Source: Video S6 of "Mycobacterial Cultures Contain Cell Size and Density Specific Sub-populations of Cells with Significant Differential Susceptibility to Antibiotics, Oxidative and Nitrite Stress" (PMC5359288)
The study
The authors grow Mycobacterium smegmatis (strain mc2 155) to mid-log phase and ask whether cells of different size, and sister cells born from equal or unequal divisions, respond differently to antibiotic, oxidative and nitrite stress.

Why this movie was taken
It follows one cell and its descendants through a temporary oxidative stress. Cells lie on an agarose pad with Middlebrook 7H9 medium at 37°C. Hydrogen peroxide (0.8 mM) is given for about 1 h (stated as t = 1:09-2:10), then replaced with fresh 7H9 and filming continues for about 6 h. Images are DIC (no fluorescence), one every 10 min; the printed clock is h:min. Coloured dots are added by the authors to track individual cells; a new colour means a new cell. The square at lower left shows what is in the pad: green for 7H9 medium, red for peroxide. Single panel. Scale bar 5 µm.

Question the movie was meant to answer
What do the tracked cell and any daughters do before, during and after peroxide exposure, and do sister cells behave alike or differently?

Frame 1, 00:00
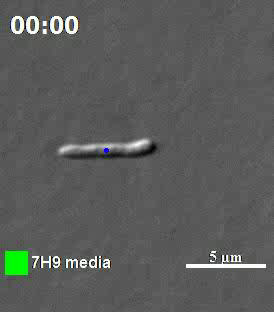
A single *Mycobacterium smegmatis* rod sits in fresh 7H9, unstressed and probably late in its division cycle. It measures about 6 µm, long for this species, yet carries one tracking dot and shows no clear constriction or separation. A septum could already be forming inside, since DIC shows refractive gradients at the cell's edges rather than internal walls. The gentle bend near one end fits a rod whose stiff envelope of peptidoglycan, arabinogalactan and mycolic acids holds its shape.

From other work, mycobacteria insert new wall at their poles, organised by Wag31 (DivIVA), usually faster at the old pole. The septum is often off-centre, so sisters can differ in length, pole age and growth rate; in rich medium a generation takes roughly three hours. Sisters often part abruptly, snapping into a V.

Peroxide will test this cell's redox defences. H2O2 crosses membranes and reacts with iron to make hydroxyl radicals that damage DNA, proteins and lipids, while catalase-peroxidase KatG, AhpC and mycothiol counter it. If the cell divides first, the movie can ask whether sisters sharing a genome and a pad stall, recover or die alike. One frame cannot show growth, so viability is still an inference.

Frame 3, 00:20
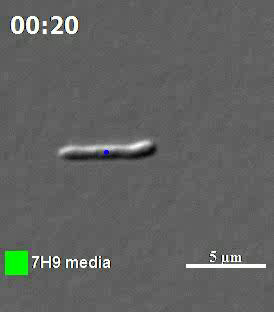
The cell has barely elongated in its first 20 minutes in 7H9. It remains one rod with the same bend, about 6 µm long, and neither pole has advanced measurably. At a three-hour doubling time, a cell this size should have gained roughly 0.4-0.5 µm, enough to see here, so polar wall insertion is probably running below its full rate.

The likeliest reason is a short lag after transfer from shaken culture to a warm agarose pad, while the cell adjusts to new temperature, oxygen and surface contact. Alternatively, it may be putting wall synthesis into a septum, which would add little length; no constriction or notch supports that yet, and the stronger edge relief fits a focus change. Damage or dormancy cannot be excluded over so short a time. This slow start matters as a baseline: a later stall in peroxide can be blamed on the oxidant only if the cell first shows growth or division.

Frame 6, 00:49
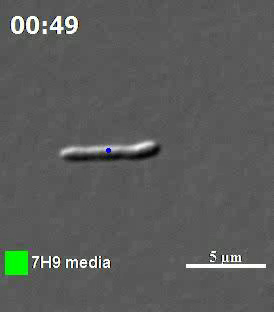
The cell is still growing very slowly at best, so the lag after mounting seems to have lasted through most of its time in 7H9 before peroxide. Over 29 minutes it lengthens by only about 0.15 µm, to roughly 6.1 µm. The small gain runs in one direction, at a steady 0.05-0.06 µm per image, but is close to the measurement limit; a three-hour doubling would have added about 0.7 µm. Both ends shift slightly the same way, so the cell has drifted and the gain cannot be assigned to the old or new pole.

Septum building remains possible. In other work, mycobacteria can complete an internal cross-wall well before the sisters snap apart, with little outward sign. Here the rod keeps its bend and smooth outline, with no constriction or V-shaped separation. It therefore seems likely to meet peroxide undivided, perhaps with two compartments inside. Its intact outline argues against lysis but does not prove active metabolism, and slow growth could itself alter how it withstands the oxidant.

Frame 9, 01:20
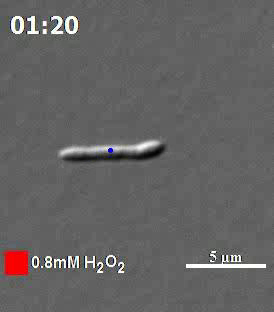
The cell is now clearly elongating, and growth has not visibly stopped in its first ten minutes or so of peroxide. It lengthens from about 6.1 to 6.4-6.5 µm, and the gain per image roughly doubles, from 0.06 µm to 0.13-0.14 µm, in the last two images around the switch to peroxide. This makes dormancy or early damage unlikely and fits recovery from the mounting lag: an untreated cell in the same study (Video S2) speeds up in much the same way, from about 0.4 to 0.7 µm per hour, over its first hour and a half. The rate still implies a doubling time of six to seven hours over the whole interval, perhaps five and a half at its end. The bent end advances further than the straight one, perhaps because it is the faster-growing pole, but drift could contribute.

The oxidant may still be diffusing through the pad, or the cell's existing KatG and AhpC may be removing it fast enough for wall synthesis to continue. In other bacteria, oxidative DNA damage can block division before it stops elongation, so continued growth does not show that the cell is unharmed. The cell meets the stress unseparated, with no visible constriction.

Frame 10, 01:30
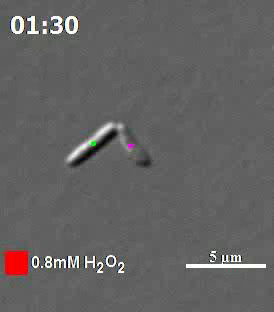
The mother cell has divided during peroxide exposure: within ten minutes the straight rod has become two sisters hinged at their new poles in a V of roughly 90°. This V-snap confirms that a cross-wall was already in place. In other work on this species the final break follows septation and takes only about 10 milliseconds, as a mechanical fracture that leaves a hinge (PMC4999543), while hydrolases such as RipA loosen the septal wall. The septum was therefore probably begun before the oxidant arrived, so this division shows a committed cycle being completed rather than a new one starting under stress. Septum building may also explain some of the earlier slow elongation.

The split is only mildly unequal, about 55:45, with sisters of about 3.9 and 3.2 µm, and the authors class it as symmetric; the shorter one inherits the formerly bent end. Its faintness does not indicate lysis, because it now lies along the DIC shear axis, which weakens edge contrast. Both outlines are intact, but survival is undecided.

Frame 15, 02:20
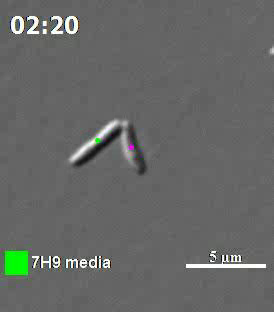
Both sisters come through the peroxide hour intact and still elongating slowly, so the oxidant has neither broken the envelope nor stopped wall synthesis. Over 50 minutes the longer sister gains about 0.2 µm and the shorter about 0.3 µm, though the shorter's faint outline at birth makes its figure less certain. Together they add about 0.6 µm per hour, hardly below the mother's average between 00:49 and 01:20. What is missing is further acceleration: an untreated cell in the same study (Video S2) was adding about 0.8 µm per hour on its own at this stage. Peroxide may be holding growth back, with NADPH and mycothiol diverted to detoxification and repair. New poles alone could also explain it, since in other work they grow slowly, at about 0.15 µm per hour, for nearly three hours after birth (PMC6978421).

The sisters stay joined or touching at their new poles while the shorter one swings inward, mainly after 01:50, narrowing the V to about 70°. Its edge contrast strengthens as it turns, supporting orientation rather than lysis as the cause of its earlier faintness. Residual outer wall probably acts as a hinge, with growth or adhesion pulling the sisters together.

Fresh 7H9 has only just returned, so recovery is untested, and the apparent difference between sisters is too small to trust yet.

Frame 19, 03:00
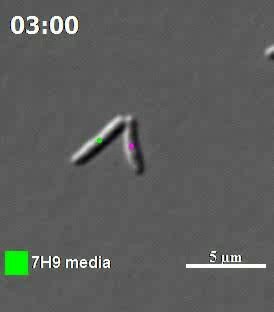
Both sisters keep lengthening in fresh 7H9 at about the same slow pace as in peroxide, so washing the oxidant out brings no immediate rebound. Over 40 minutes the longer gains about 0.2 µm and the shorter 0.2-0.3 µm, together about 0.7 µm per hour. Each gain is close to the measurement limit, so any difference between the sisters remains doubtful.

Removing peroxide does not undo damage at once. The cells probably still have to repair DNA and oxidised proteins and restore their mycothiol and NADPH pools, although delayed growth at their new poles could look the same. A neighbour's tip advances steadily into view, opposite to the sisters' slight drift, which suggests this pad can support growth, but the rest of that cell is hidden.

The V closes gradually from about 70° to 60°, with the new poles still together. The hinge therefore holds while growth or adhesion folds the pair. Neither sister lyses or shows a constriction.

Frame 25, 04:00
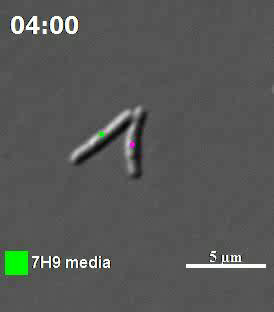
Both sisters are now clearly building wall faster, and their growth keeps speeding up over the second hour after peroxide was removed. Over 60 minutes each gains about 0.7-0.8 µm, reaching roughly 4.9 and 4.4 µm, against about 0.3-0.4 µm per hour before. The oxidative damage was therefore compatible with renewed growth, probably because repair and restored redox balance released resources. The new poles are now two and a half hours old, though, near the age at which they begin fast growth in other work (PMC6978421), so their maturation could explain the same rise. The shorter sister's relative growth is slightly faster, so a difference between sisters is back in question.

The V closes further, to roughly 45-50°. From about 03:30 the shorter sister's new pole slides gradually past its sibling's, so the end-to-end hinge is loosening into side contact. Elongation against that contact probably drives the sliding, but cell movement prevents assigning growth to one pole.

The neighbour's tip shifts abruptly around 03:30, then nearly leaves view, making its earlier advance weak evidence of growth. Neither sister shows a constriction.

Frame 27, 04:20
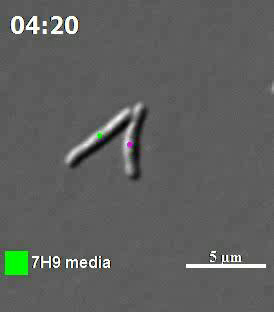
Both sisters keep building wall at an improved pace, so recovery of growth looks sustained rather than a brief burst. Each gains about 0.3-0.4 µm in 20 minutes, reaching roughly 5.3 and 4.7 µm. If that rate held, doubling would take between three and four hours: faster than the mother's pace and near that known for rich medium, although the interval is short. Redox balance and precursor supply have therefore probably recovered enough to support polar synthesis. The nearly equal gains weaken the earlier suggestion that the shorter sister grows faster.

The longer sister's far, old pole advances while its new pole stays almost in place beside its sibling. This fits the old-pole bias known in mycobacteria, but slight drift and the lack of a wall label leave it unproven. The shorter sister's new pole slips a little further past its sibling, consistent with growth sliding the pair, while the V stays near 45-50°. Neither shows a constriction, so no new division is evident.

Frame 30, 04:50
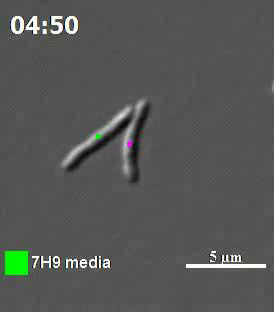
Both sisters keep building wall through fresh 7H9, now more than two and a half hours after peroxide, which argues that recovery is stable and not followed by a delayed arrest. In 30 minutes each adds roughly 0.4-0.5 µm in small steps, reaching about 5.7 and 5.1 µm. The implied doubling time is near four hours, so the earlier acceleration has levelled off.

The sisters began about 0.7-0.8 µm apart and still differ by about 0.6 µm. Equal additions to unequal cells mean that the shorter has grown more relative to its birth size, though its faint outline at birth makes that length uncertain.

The longer sister again gains mostly at its old pole, where a gentle bend deepens. The shorter sister's two ends move apart, its new pole pushing further past its sibling. This fits growth at both poles, so the old-pole bias may not hold in this cell, although sliding could contribute. The V narrows slightly, to about 40°, and neither cell shows a constriction; internal septa would be hard to see.

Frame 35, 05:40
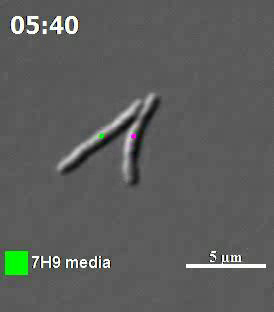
Both sisters keep elongating three and a half hours after peroxide, and at nearly the same relative rate. The longer gains roughly 0.9 µm in 50 minutes, reaching about 6.6 µm, while the shorter gains about 0.8 µm, reaching roughly 5.9 µm; each would double in a little under four hours. They therefore stay about 0.7 µm apart, almost the gap they were born with, and neither lags behind the other. Both outlines argue against delayed lysis or arrest.

The new poles advance steadily side by side, while the longer sister's old pole moves less and the shorter's barely moves. This weakens the earlier old-pole bias and may mean the new poles have matured into active growth sites, as known in mycobacteria, though drift of the pair could exaggerate it. The shorter sister curves more closely along its sibling and the V narrows to about 35°, probably through growth against adhesive contact.

The longer sister has reached about its mother's length before separation, yet neither shows a convincing constriction. A hidden septum is possible, as the mother's V-snap showed.

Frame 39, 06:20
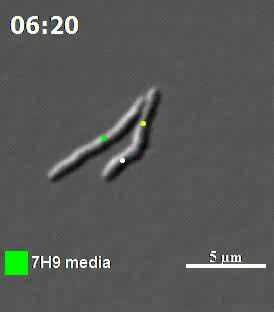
The shorter sister has completed a division of its own. Between 06:10 and 06:20 it folds at an off-centre hinge and its old-pole daughter swings about 45-50° toward the longer sister. This V-snap gives unequal daughters, roughly 4 µm on the new-pole side and 2.8-2.9 µm on the old-pole side, still joined or touching. Its own birth came at about 01:30, so the septum was almost certainly built after peroxide, unlike the mother's. Recovery therefore includes septation, although the interval of about 4 h 50 min is long for rich medium.

The longer sister keeps elongating, from about 6.6 to 7.6-7.8 µm, without visibly separating. It has added about as much length since birth as its sibling, roughly 4 µm, so the smaller-born sister divides first: growth is similar, but cell-cycle timing differs. Lingering DNA damage could delay its septum, but so could ordinary variability between sisters, or a septum may be hidden. Its sharper mid-cell bend appears with the snap and may come from contact with its neighbour.

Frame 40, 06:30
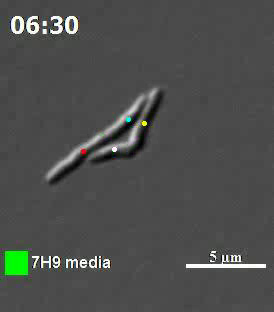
The longer sister has probably divided too, about ten minutes after its sibling. The authors now track two cells within it, but its separation is much less obvious than the earlier V-snaps. The bend seen in its middle at 06:20 has eased, while gentle angles appear nearer its ends, with no wide gap or constriction. An internal septum may be complete while the outer wall still joins the daughters, and contact could also contribute to the bends. Its exact division site, and so the daughters' sizes, remain uncertain.

The shorter sister's old-pole daughter keeps folding, swinging another 25-30° until its tip nearly meets the longer sister's old-pole side. The hinge is therefore still flexible after the initial snap, and residual wall tension or adhesion probably pulls the daughter inward.

The earlier contrast in cell-cycle timing now looks overstated: first visible or scored divisions differ by one imaging interval, after roughly five hours each. Both peroxide-exposed sisters therefore probably recover septation as well as growth.

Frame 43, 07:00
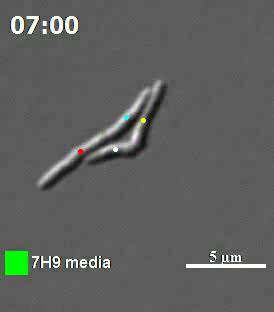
All four granddaughters, counting the two scored in the longer sister, keep building wall in 7H9, so divisions after peroxide are followed by continued growth. The longer sister's pair gains about 1 µm end to end, from roughly 8 to 9 µm. The shorter sister's new-pole daughter adds about 0.4-0.5 µm, and its old-pole daughter probably 0.2-0.3 µm. Together these gains imply a doubling time near three hours, close to that known for rich medium, though 30 minutes is too short for precision.

The outer ends move apart while the shorter sister's hinge stays nearly still. Growth is therefore probably concentrated at established poles, with the newly made poles yet to mature, as in other mycobacteria; without a wall label this stays unproven.

The shorter sister's fold has stopped closing, so tension or contact forces have probably balanced. The longer sister's pair still shows no snap or gap, leaving its division site and separation unconfirmed. None of the cells shows lysis.

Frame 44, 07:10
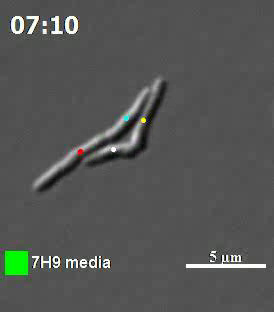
Growth continues at about the same pace five hours after peroxide, with wall still being added toward the established poles. In ten minutes the longer sister's pair gains 0.3-0.4 µm, almost all at the old-pole end, while its opposite end barely advances. The outer tips of the shorter sister's two daughters each extend by roughly 0.2 µm, while their shared hinge stays nearly still. That makes whole-group drift an unlikely explanation and fits young division-site poles not yet growing much, although each step is near the measurement limit and the longer pair could also be sliding.

The one-sided gain in the longer pair modestly revives the old-pole bias doubted at 05:40, but one interval cannot settle it. The shorter sister's folded daughters keep their angle, so the hinge still holds. The longer pair shows no snap or clear gap, but a slight bend sharpens a little toward the new-pole side of its middle. This may be a weak point where only outer wall joins two finished daughters, or the pair buckling as it lengthens beside its folded neighbours.

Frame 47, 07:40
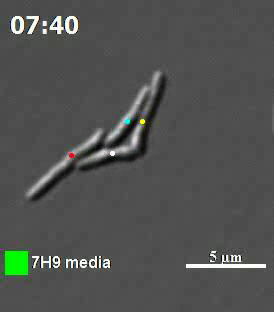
The longer sister has finally separated. Between 07:20 and 07:30 its daughters part, at the slight bend, a little over 40% of the way from the new-pole end, giving by 07:40 roughly 6.2 µm on the old-pole side and 4.6 µm on the new-pole side. This confirms the division scored at 06:30 and fixes its site. Their fresh poles slip sideways and slightly overlap instead of hinging into a wide V. Besides V-snapping, this species is known to separate in a straight mode, which is just as fast and is favoured by physical confinement or by adhesion between the daughters (PMC4999543); here the folded daughter alongside probably limits swinging.

Visible separation comes about six hours after this sister's birth and 70 minutes after its sibling's V-snap. So 06:30 understated the difference in separation timing, although septum completion could have been closer; slow wall hydrolysis or crowding might delay the break.

All four granddaughters have lengthened over the half hour: the longer pair by about 1 µm combined, each of the others by roughly 0.3-0.5 µm. Both post-peroxide lineages have therefore recovered growth and completed an unequal division.

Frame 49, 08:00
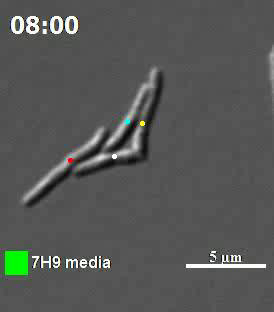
All four granddaughters keep building wall at or near full pace, almost six hours after peroxide was removed. The longer sister's old-pole daughter gains about 0.5-0.6 µm in 20 minutes, its new-pole daughter about 0.3 µm, and the shorter sister's daughters about 0.3-0.5 µm each. That implies doubling in roughly two and a half to three hours, about what rich medium supports, so completing division has not stalled either lineage.

The longer sister's old-pole daughter extends mostly at its old pole, while its fresh pole moves little. This fits the mycobacterial old-pole bias better than before. The shorter sister's hinge, however, now moves outward by about 0.3 µm, mainly after 07:50. Its division-site poles may be starting to grow, or the neighbouring daughter's fresh pole may be pushing the folded pair as it lengthens against it.

The pair remains joined or touching. No cell lyses or visibly divides again, so these granddaughters' own division timing is untested.

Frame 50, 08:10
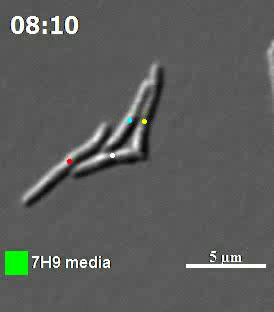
The four granddaughters continue to add wall six hours after peroxide was removed, but the longer sister's old-pole daughter now gains at its other end. It lengthens by about 0.2-0.3 µm, and its fresh pole advances past its sibling while its old pole stays put. This weakens the old-pole bias favoured at 08:00. The fresh pole, about 40 minutes after visible separation, may be starting to grow, or old-pole growth may be sliding the whole rod forward along its neighbours. One interval without a wall label cannot separate these.

The shorter sister's daughters extend mainly at their outer tips, the new-pole daughter by roughly 0.25 µm and the folded one by about 0.1 µm, and their hinge is nearly still. Its outward shift before 08:00 has therefore paused, so steady growth at those division-site poles is unlikely. The longer sister's new-pole daughter gains perhaps 0.2 µm, close to the measurement limit.

The folded daughter keeps a bend where a neighbour's fresh pole rests against it, which fits contact better than a division site. No cell lyses or separates.

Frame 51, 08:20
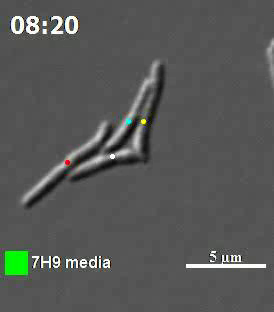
All four granddaughters are still lengthening a little over six hours after peroxide was removed, with no lysis, arrest or new separation. Each gains only about 0.1-0.2 µm in ten minutes, near the measurement limit, so none can be called the fastest. The shorter sister's two daughters extend at their outer tips: the folded one slides a little further along the longer sister's old-pole daughter, its sibling adds perhaps 0.2 µm, and their hinge barely moves. The established poles therefore probably remain their main growth sites.

The longer sister's old-pole daughter gains only about 0.1 µm, shared between its ends. Its one-sided advance at 08:10 has not continued, so that step was probably partly sliding. Its new-pole daughter gains perhaps 0.2 µm in all, with its fresh pole edging about 0.1 µm into the gap between its sibling and the folded daughter and its far end moving a similar amount. Whether division-site poles have begun to grow, 50 minutes after separation, cannot be settled from so small a step.

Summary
*M. smegmatis* lengthens by adding wall near its poles and divides by building an internal cross-wall that later breaks. Here one rod of about 6 µm grew little until about 00:49, probably a mounting lag, then reached about 6.5 µm by 01:20, early in peroxide. By 01:30 it had snapped into sisters of about 3.9 and 3.2 µm, probably along a septum begun before the stress. Both stayed intact and lengthened slowly, together about 0.6-0.7 µm per hour, through 02:20 and 03:00. That barely falls short of the mother's own pace, but lacks the further acceleration of an untreated cell in the same study (Video S2). Growth was clearly faster by 04:00, perhaps because KatG, AhpC, mycothiol and repair had freed resources, perhaps because the new poles had matured. The shorter sister V-snapped between 06:10 and 06:20; the longer was scored as two cells at 06:30 but parted visibly only between 07:20 and 07:30. All four granddaughters were still growing at 08:20; from 06:30 to 08:00 their gains implied a doubling time near three hours. This fits survival with a delay in growth rather than killing. Cells in a second field with the same exposure (Video S5) also barely lengthened until about 03:00 and then sped up, but no unexposed sisters are shown, so peroxide is not proved to be the cause.

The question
The movie answers this partly. What the cells did is clear: the tracked cell grew slowly before peroxide (00:00-01:09), divided during it (01:30), and its daughters grew slowly through and after it (02:20-03:00), then sped up (04:00). The authors class this division as symmetric, and the sisters were alike in fate and growth: both survived, regrew at nearly the same relative rate and divided unequally, leaving four growing granddaughters (08:20). They differed in timing. The smaller-born sister separated first, at 06:20, about 70 minutes before its sibling at 07:30, though the authors' scoring puts the gap at ten minutes. One lineage without an untreated control cannot show whether birth size caused the timing difference, or whether that difference exceeds normal variability.

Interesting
1. Division was completed in peroxide. The mother snapped within about 20 minutes of exposure, so the last step of separation may tolerate this stress. The event is certain; a pre-built septum is likely, because in this species the break follows septation and takes about 10 milliseconds (PMC4999543). A fluorescent Wag31 or FtsZ fusion with a membrane dye could date the septum, and adding peroxide at different septal stages would test commitment.

2. The longer sister's pair stayed end to end for about an hour after scoring, bent slightly, then slid apart without a wide V. A straight mode of separation is known in this species and is favoured by confinement or adhesion (PMC4999543), so the folded neighbour may explain the missing V; slow RipA-dependent hydrolysis could explain the delay. I am moderately sure of the delay. Membrane dye, RipA depletion and isolated versus crowded cells would separate these.

3. The sisters divided with opposite asymmetry: the old-pole daughter was larger in the longer sister (about 6.2 versus 4.6 µm) but smaller in the shorter (about 2.9 versus 4 µm). Old-pole daughters are usually larger in other work (PMC5871693), so stress or contact may have shifted polar growth. The sizes are fairly secure; the cause is a guess. Pulse-labelling with fluorescent D-amino acids, with and without peroxide, across many lineages would test it.

